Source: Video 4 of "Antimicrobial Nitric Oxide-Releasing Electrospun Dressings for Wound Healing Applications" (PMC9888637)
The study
The authors electrospin polycaprolactone (PCL)/gelatin membranes, crosslink them with genipin, load them with an NO donor (N-diazeniumdiolate), and test material properties, NO release, effects on bacteria and effects on human skin cells.

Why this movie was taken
It is one condition of an in vitro wound gap assay. Human HaCaT keratinocytes expressing GFP (green, marks the cells) were seeded in a two-well culture insert; removing it left a cell-free gap. Cells are in culture medium previously exposed for 24 h to a 50:50 PCL/gelatin membrane carrying the NO donor (indirect test; no membrane contact). Other videos show other blends, with and without NO, and an untreated control. Single fluorescence view, 10x objective, live, one image every 30 min over 16 h (33 frames). The black side bands are outside the image. No clock or scale bar is visible in the frames checked.

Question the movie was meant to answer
How do the cells and the gap between them behave over time in this membrane-conditioned medium?

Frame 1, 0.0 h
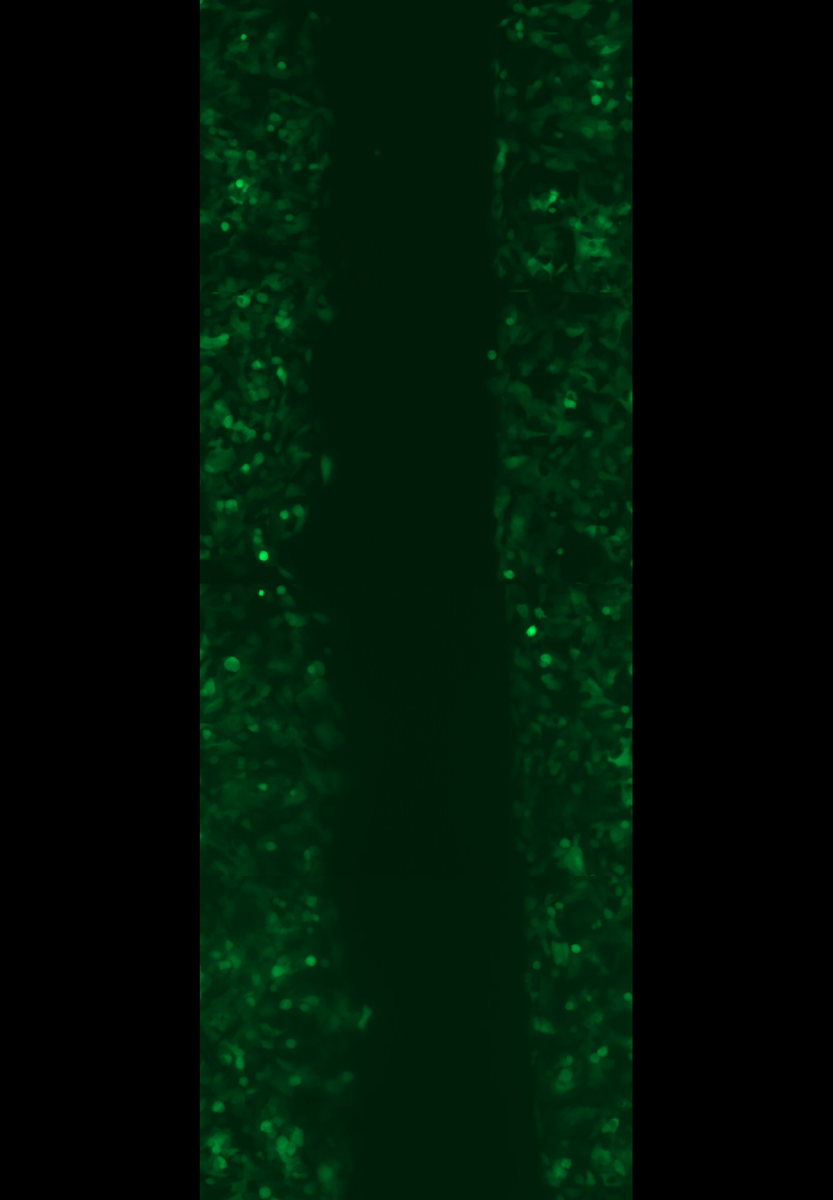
The keratinocytes here form two confluent epithelial sheets facing a strip of bare substrate, a simplified version of an epidermal wound. HaCaT cells are held together by cadherin junctions and desmosomes. In other epithelial gap assays, cells at a newly freed edge polarise, extend Rac- and actin-driven lamellipodia, grip the substrate through integrins and pull the rows behind them forward, while division adds cells. Because the insert leaves a gap without cutting cells, closure should rely on free space and soluble cues more than on damage signals. The cue tested is medium conditioned by the NO-donor membrane. In other work NO donors sped HaCaT migration at micromolar doses, through cGMP and Rho GTPases, and were toxic near millimolar ones [PMC4370851], but NO is short-lived, so the cells here may mostly meet residual donor, nitrite and material leached from the membrane.

At the start, the gap is essentially empty and migration has barely begun. The margins are nearly straight apart from a shallow bay in one sheet and a single cell further along that margin standing ahead of its row by about a sixth of the gap's width. Most edge cells lie along the margin without broad protrusions. GFP varies between cells, probably through uneven expression and cell thickness; the brightest compact, round cells could be mitotic, loosely attached or dying, which one frame cannot settle.

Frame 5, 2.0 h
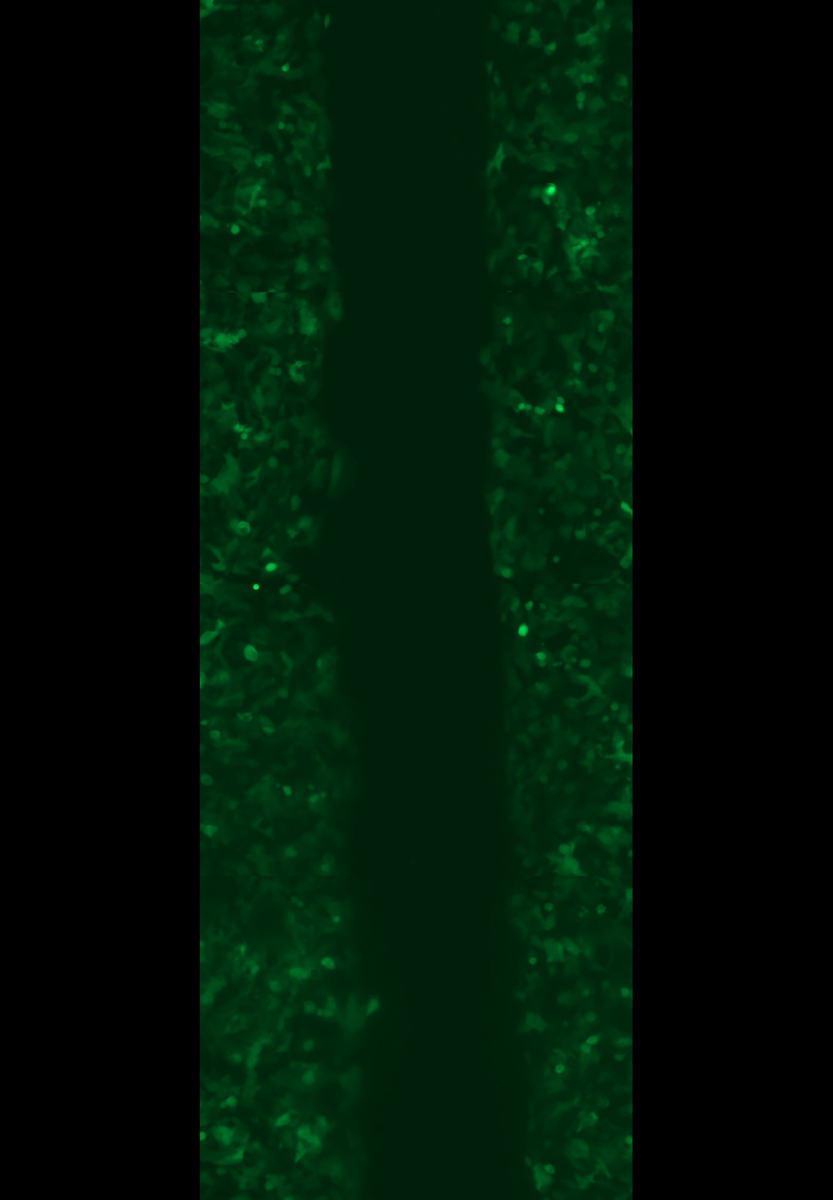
Both keratinocyte sheets have started to migrate, narrowing the gap by roughly a tenth. The margins advance toward each other, which stage drift could not produce, and traceable cells several rows back also move gapward, so the sheets are advancing collectively.

At the margin, one spindle-shaped cell acquires a broad, faint fringe on its free side by 0.5 h and keeps it as it advances. This is probably a thin lamella driven by Rac and branched actin, dim because it holds little GFP-filled cytoplasm.

The compact, round cells now show different fates. Some elongate and flatten, as expected for cells re-adhering or respreading after division. A few others break into clusters of bright knobs, suggesting apoptotic blebbing, although vigorous blebbing without death is possible. Such cells are scattered behind a moving margin, so the conditioned medium has not blocked early migration; whether it contributes to the blebbing needs the untreated control.

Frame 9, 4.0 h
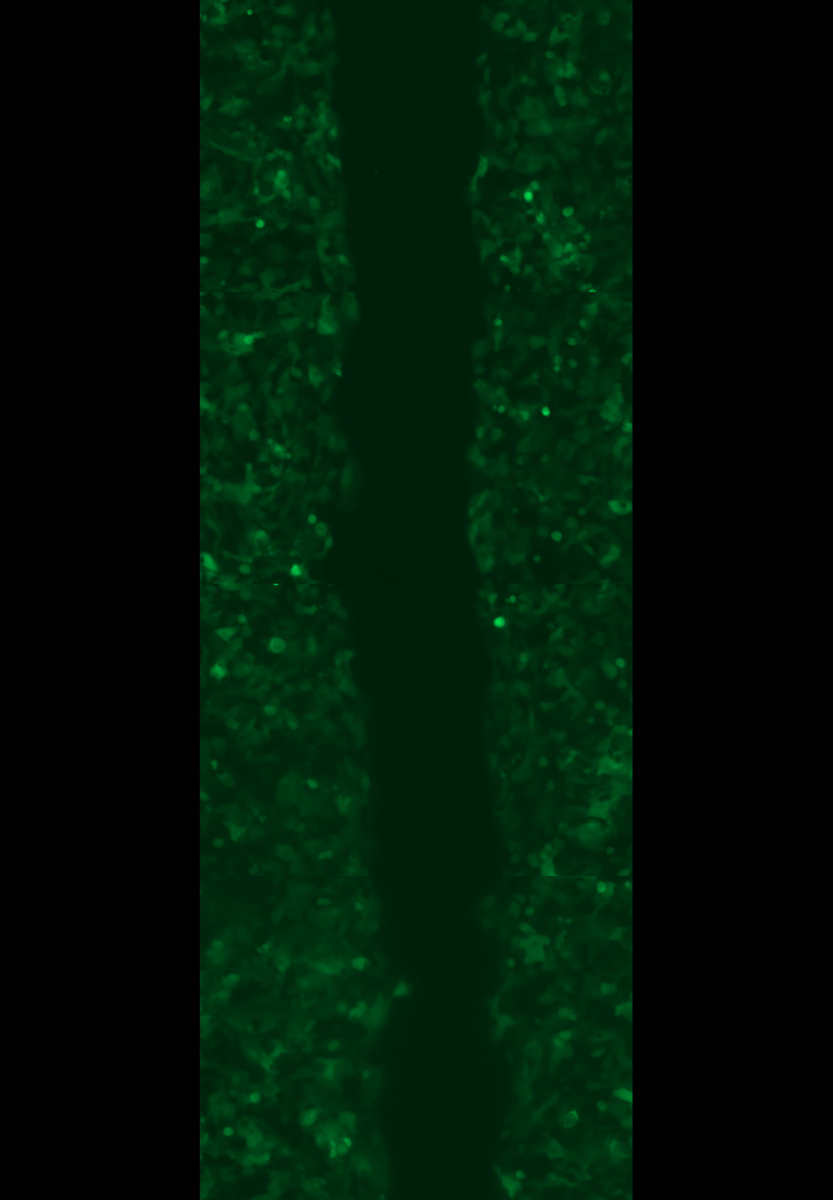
The keratinocyte sheets are closing the gap faster than in the first two hours: it loses roughly another fifth of its width, and both margins stay fairly coherent. Traceable bright cells several rows back on both sides travel gapward about as far as the edge. The rear is therefore keeping pace, as expected if cadherin junctions transmit pull and follower cells crawl too. The acceleration probably reflects rows becoming polarised after release. The fringed spindle cell still lies along the margin, and no finger of leader cells has broken away.

Near one margin, a slender cell narrows by 3.0 h and rounds up by 3.5 h, through mitotic rounding or loss of adhesion; no division is visible yet. Further back, a round cell gives way to scattered small bodies from 3.5 h, and another cluster of knobs appears by 4.0 h, consistent with apoptosis. These probable deaths have not stalled the sheets.

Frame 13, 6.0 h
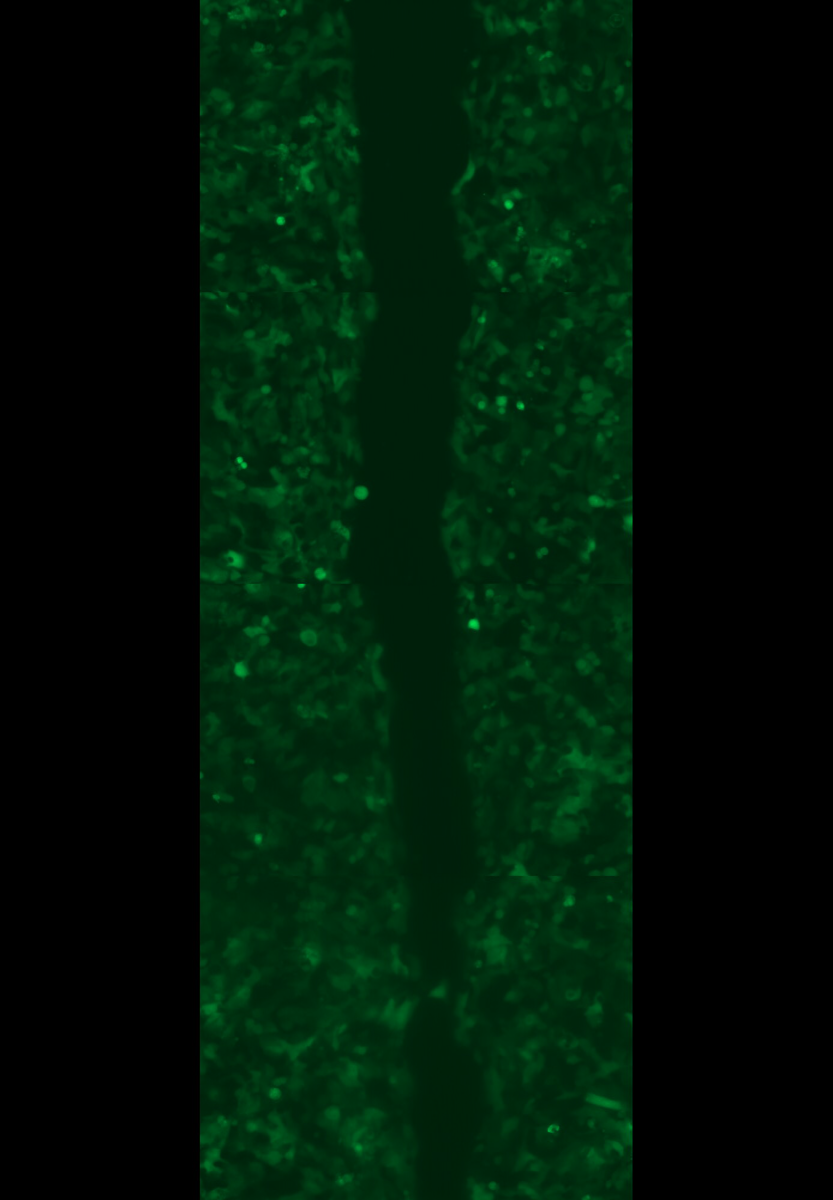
The keratinocyte sheets are still advancing collectively, and the gap loses about two fifths of its remaining width, a larger absolute loss than in the previous two hours. Bright cells behind both margins keep pace with the edge, so coordinated migration can account for most of this without invoking new divisions. Where the gap is narrowest, the cell that has stood ahead of its row since the start increases its lead up to 5.5 h and nearly reaches the opposite sheet, though contact is not clear. It acts alone rather than drawing out a finger of cells.

The spindle cell with the broad, faint fringe withdraws it by 5.0 h and becomes a smooth sphere by 6.0 h. Its brightness probably reflects GFP packed into a thicker body; mitotic rounding is plausible, but no division follows yet. The margin advances least at this cell, as expected if losing its lamella removes its pull. Nearby, round cells become a knobbly clump, suggesting blebbing. The shallow bay beside them was present from the start and keeps pace, so rounding there did not create it. Near the opposite margin, a compact cell stays round throughout, longer than typical mitotic rounding, favouring weak adhesion or death.

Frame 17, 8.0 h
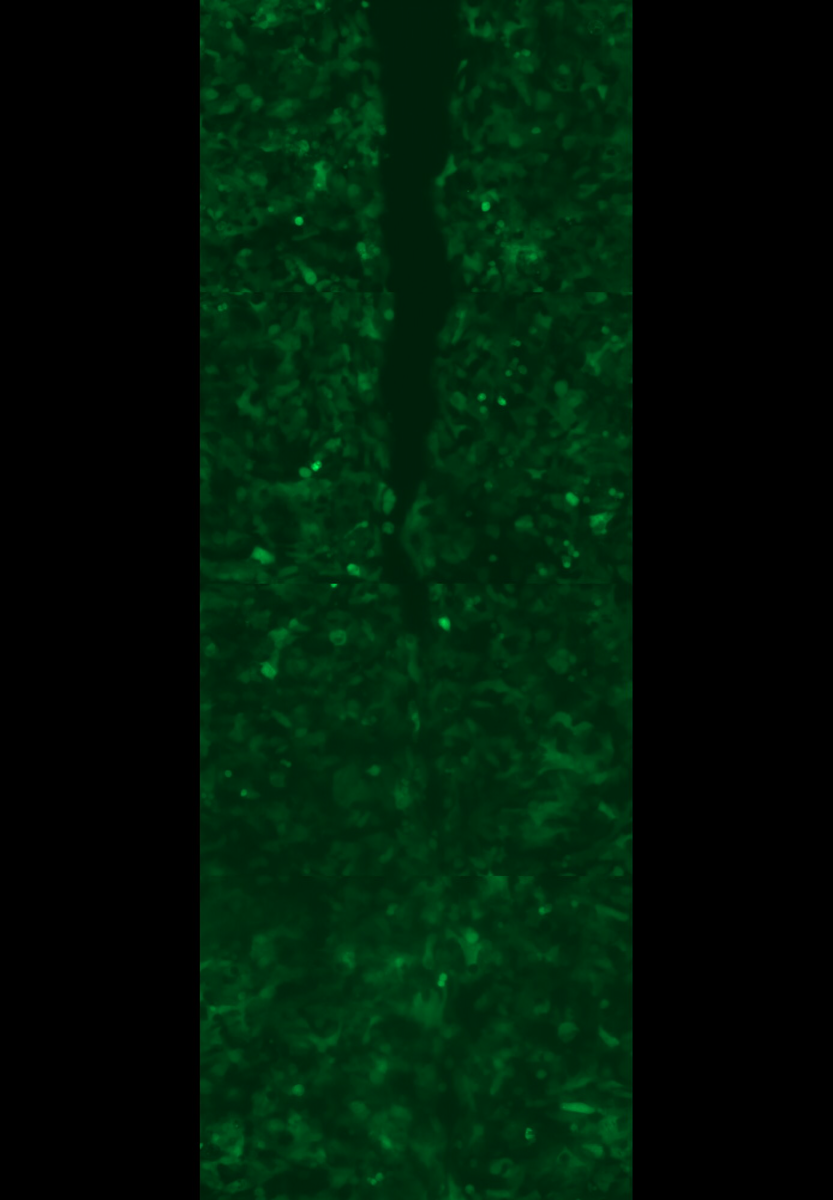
The two keratinocyte sheets have met and joined across about half the wound's length, and roughly seven tenths of the remaining open area is gone. First contact comes between 6.5 and 7.0 h, through the single cell that projected ahead of its row. On meeting the opposite sheet it turns along the seam at 7.0 h and contracts to a bright oval at 7.5 h and a two-lobed body at 8.0 h, which could be division, contraction or death. Joining spreads both ways from there, with another stretch meeting separately. The half still open did not start wider; its margins have advanced more slowly since the beginning. Closing order therefore follows local migration speed, not starting width. The margins abut without obvious overlap, consistent with contact inhibition of locomotion, and are probably building cadherin junctions, though GFP cannot show these.

The smooth sphere becomes lobed at 7.0 h, then respreads by 7.5 h as an elongated body with a thinner one beside it. This favours division with blebbing during cytokinesis, although recovery of a single cell is possible. Its smaller neighbour stays compact, with poor adhesion or death still plausible. That margin has now nearly met the opposite sheet, so the rounding delayed closure at most locally.

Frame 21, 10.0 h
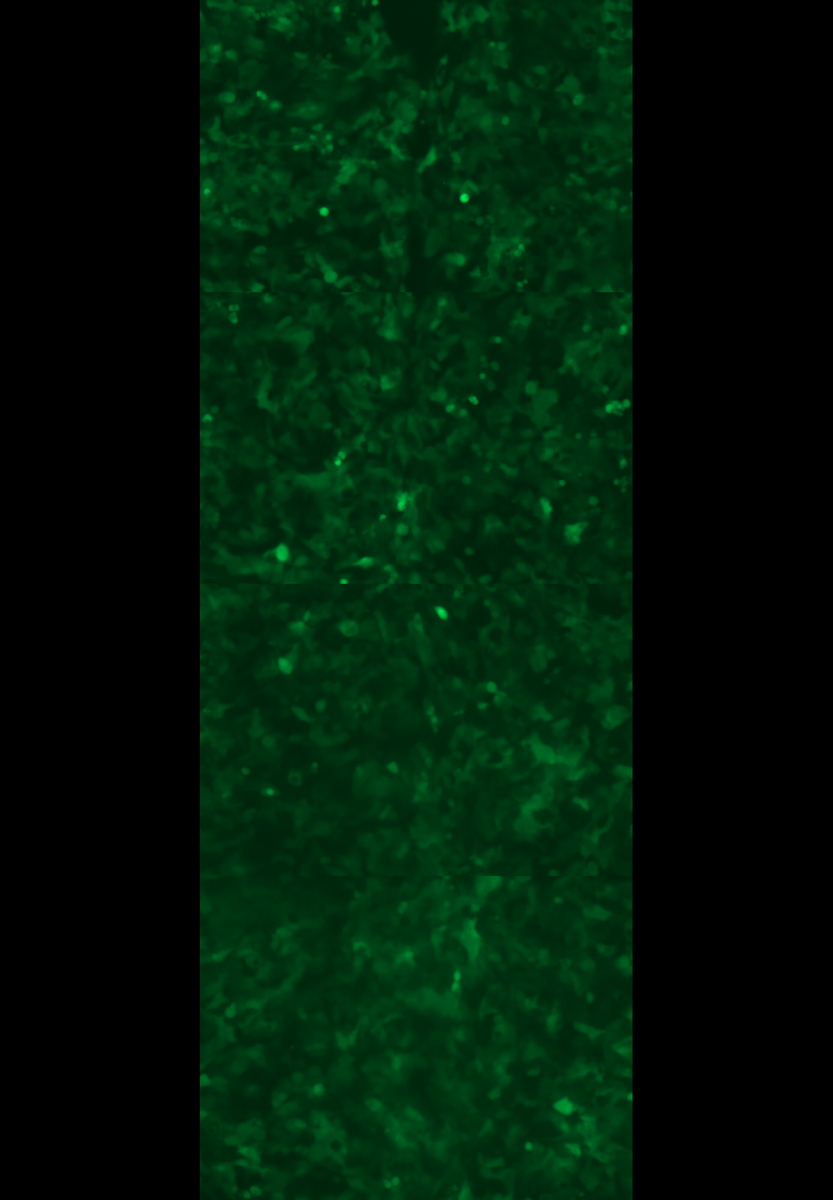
The keratinocytes have nearly restored a continuous sheet, closing almost nine tenths of the remaining open area. The narrow passage seals by 8.5 h, then the part still open narrows along its whole length and margins meet over most of it between 9.0 and 10.0 h. A separate bridge forms ahead of the main junction, leaving a thin slit and an open end wedge. Closure therefore depends on both sheets advancing broadly, not only on zippering from the first contact.

Two compact cells, one behind each margin, approach each other by at least the whole width of the gap that lay between them. They stay round for two hours, so neighbours probably carry them. Behind already joined margins, cells keep flowing toward the seam, faster some rows back than beside it, and the sheets do not obviously overlap. This fits contact inhibition at the front while followers compact behind it.

The body that respread at 7.5 h becomes brighter and more compact at the seam by 9.5 h and ragged by 10.0 h, which makes blebbing or death more likely than simple contraction; its earlier division remains unproven.

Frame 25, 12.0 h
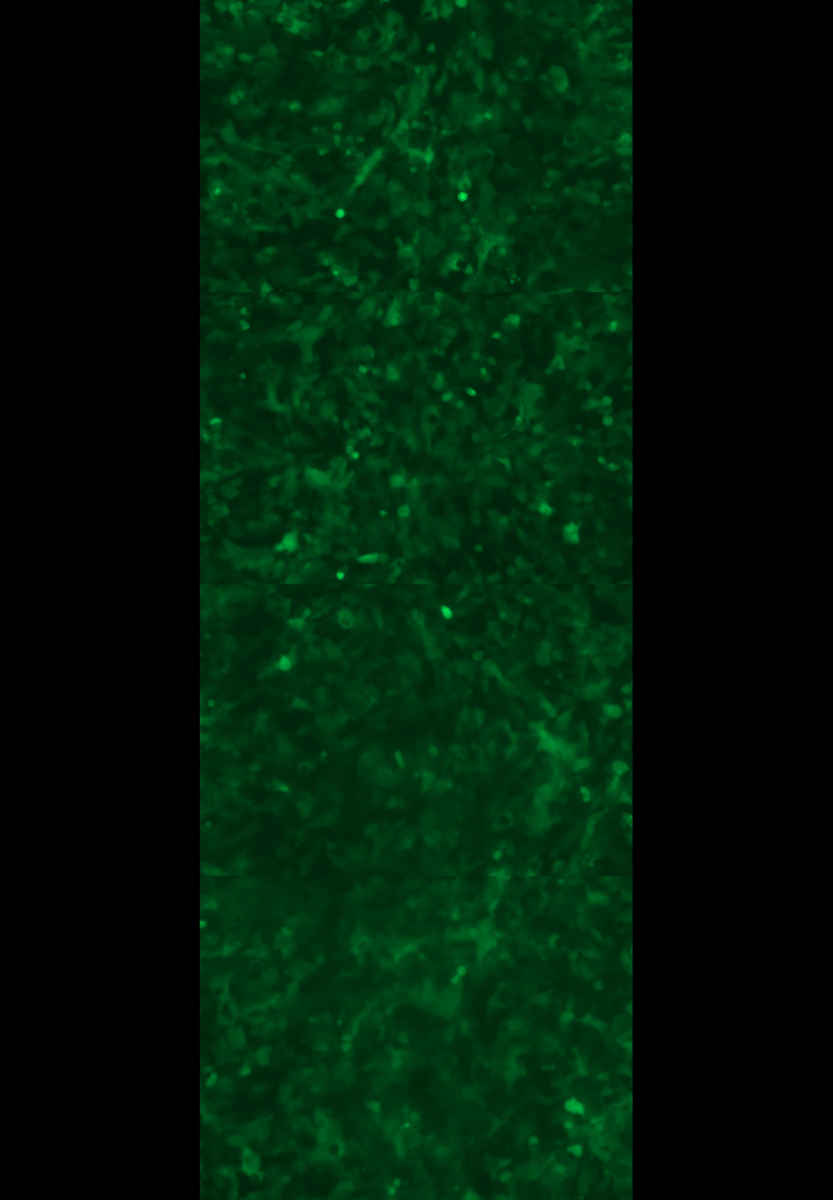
The keratinocytes have completed the epithelial sheet within this field. The remaining thin slit becomes hard to distinguish by 10.5 to 11.0 h, and the open wedge narrows until cells cover it by 12.0 h.

The two compact cells flanking the last-closing region still converge at first, well after the gap between them has closed, so the joined tissue goes on compacting; they stop approaching by about 11.5 h. One keeps drifting toward the seam more slowly, while the other reverses slightly. The opposing sheets are therefore no longer advancing independently, as expected when contact inhibition removes free space and the joined tissue shares forces, probably through new cadherin junctions. Local rearrangement continues: one cell near the seam becomes long and slender, perhaps stretched or squeezing between neighbours.

Behind the seam, a smooth round cell turns knobbly by 11.0 h and breaks into smaller bodies by 12.0 h, favouring apoptosis. The bright seam body also becomes lobed by 11.0 h, separates into pieces at 11.5 h and leaves a dimmer round body at 12.0 h, more like blebbing and loss of GFP than respreading. Scattered death has not prevented closure, but attributing it to the conditioned medium still needs the control.

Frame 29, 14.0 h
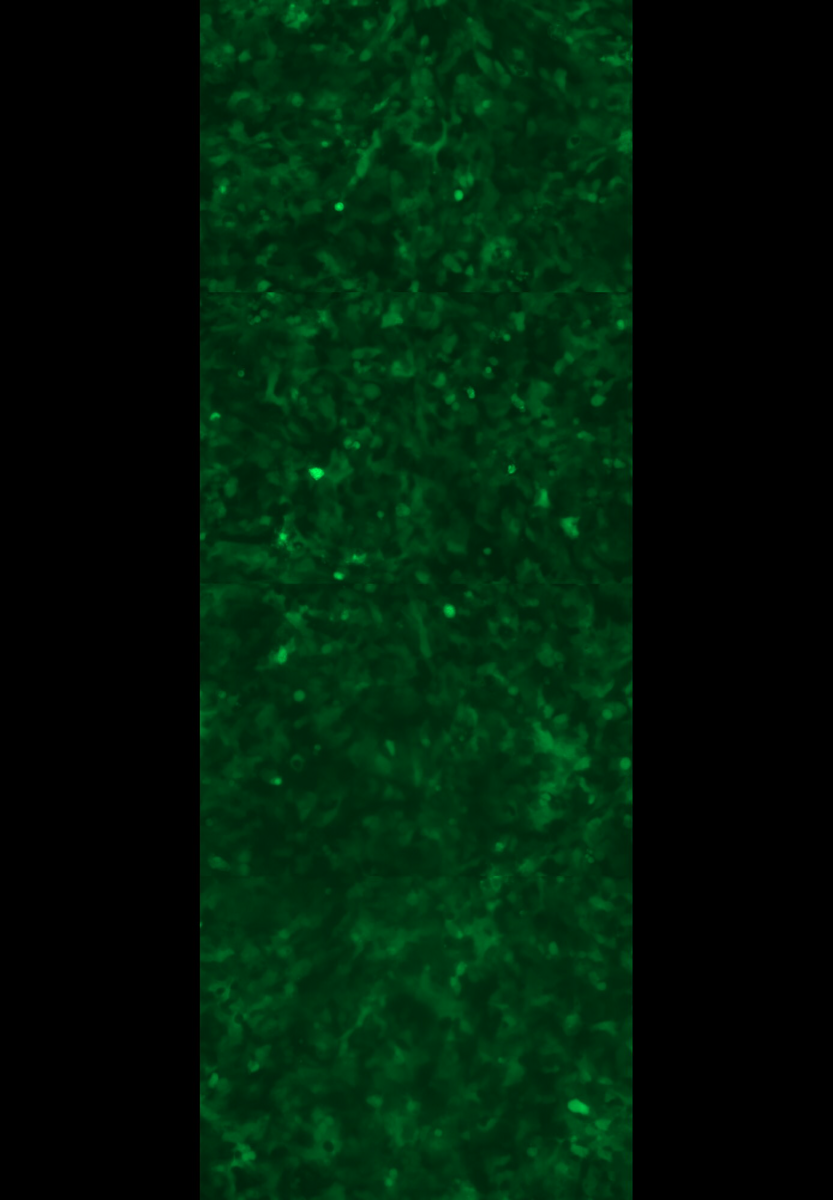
The closed keratinocyte sheet has settled, and the main activity is now turnover of single cells. No gap reopens along the seam. Convergence has ceased, and the two sides even drift apart very slightly, at a small fraction of their closing speed, so the tissue may be relaxing. This supports contact inhibition and crowding now holding the cells in place. Small shape changes continue near the seam, where one slender cell bends into an arc, probably fitting around a neighbour.

Behind the former margin, a spread cell contracts into a bright compact body by 12.5 h, then breaks into knobs by 13.5 h. An elongated cell nearby shortens and turns ragged over the same period, and another, across the seam, becomes compact and then knobbly by 14.0 h. A rounded cell with a dim centre, recognisable since the first frame and carried gapward with its sheet, is intact at 12.5 h and in fragments at 13.0 h, so it was probably alive but poorly spread until then. These sequences favour apoptosis over mitosis, with contraction probably caspase- and actomyosin-driven. A fourth spread cell contracts abruptly at 13.5 h, its fate unresolved. No lasting holes appear, so neighbours probably cover these sites, perhaps extruding the dying cells. The conditioned medium's contribution remains unknown.

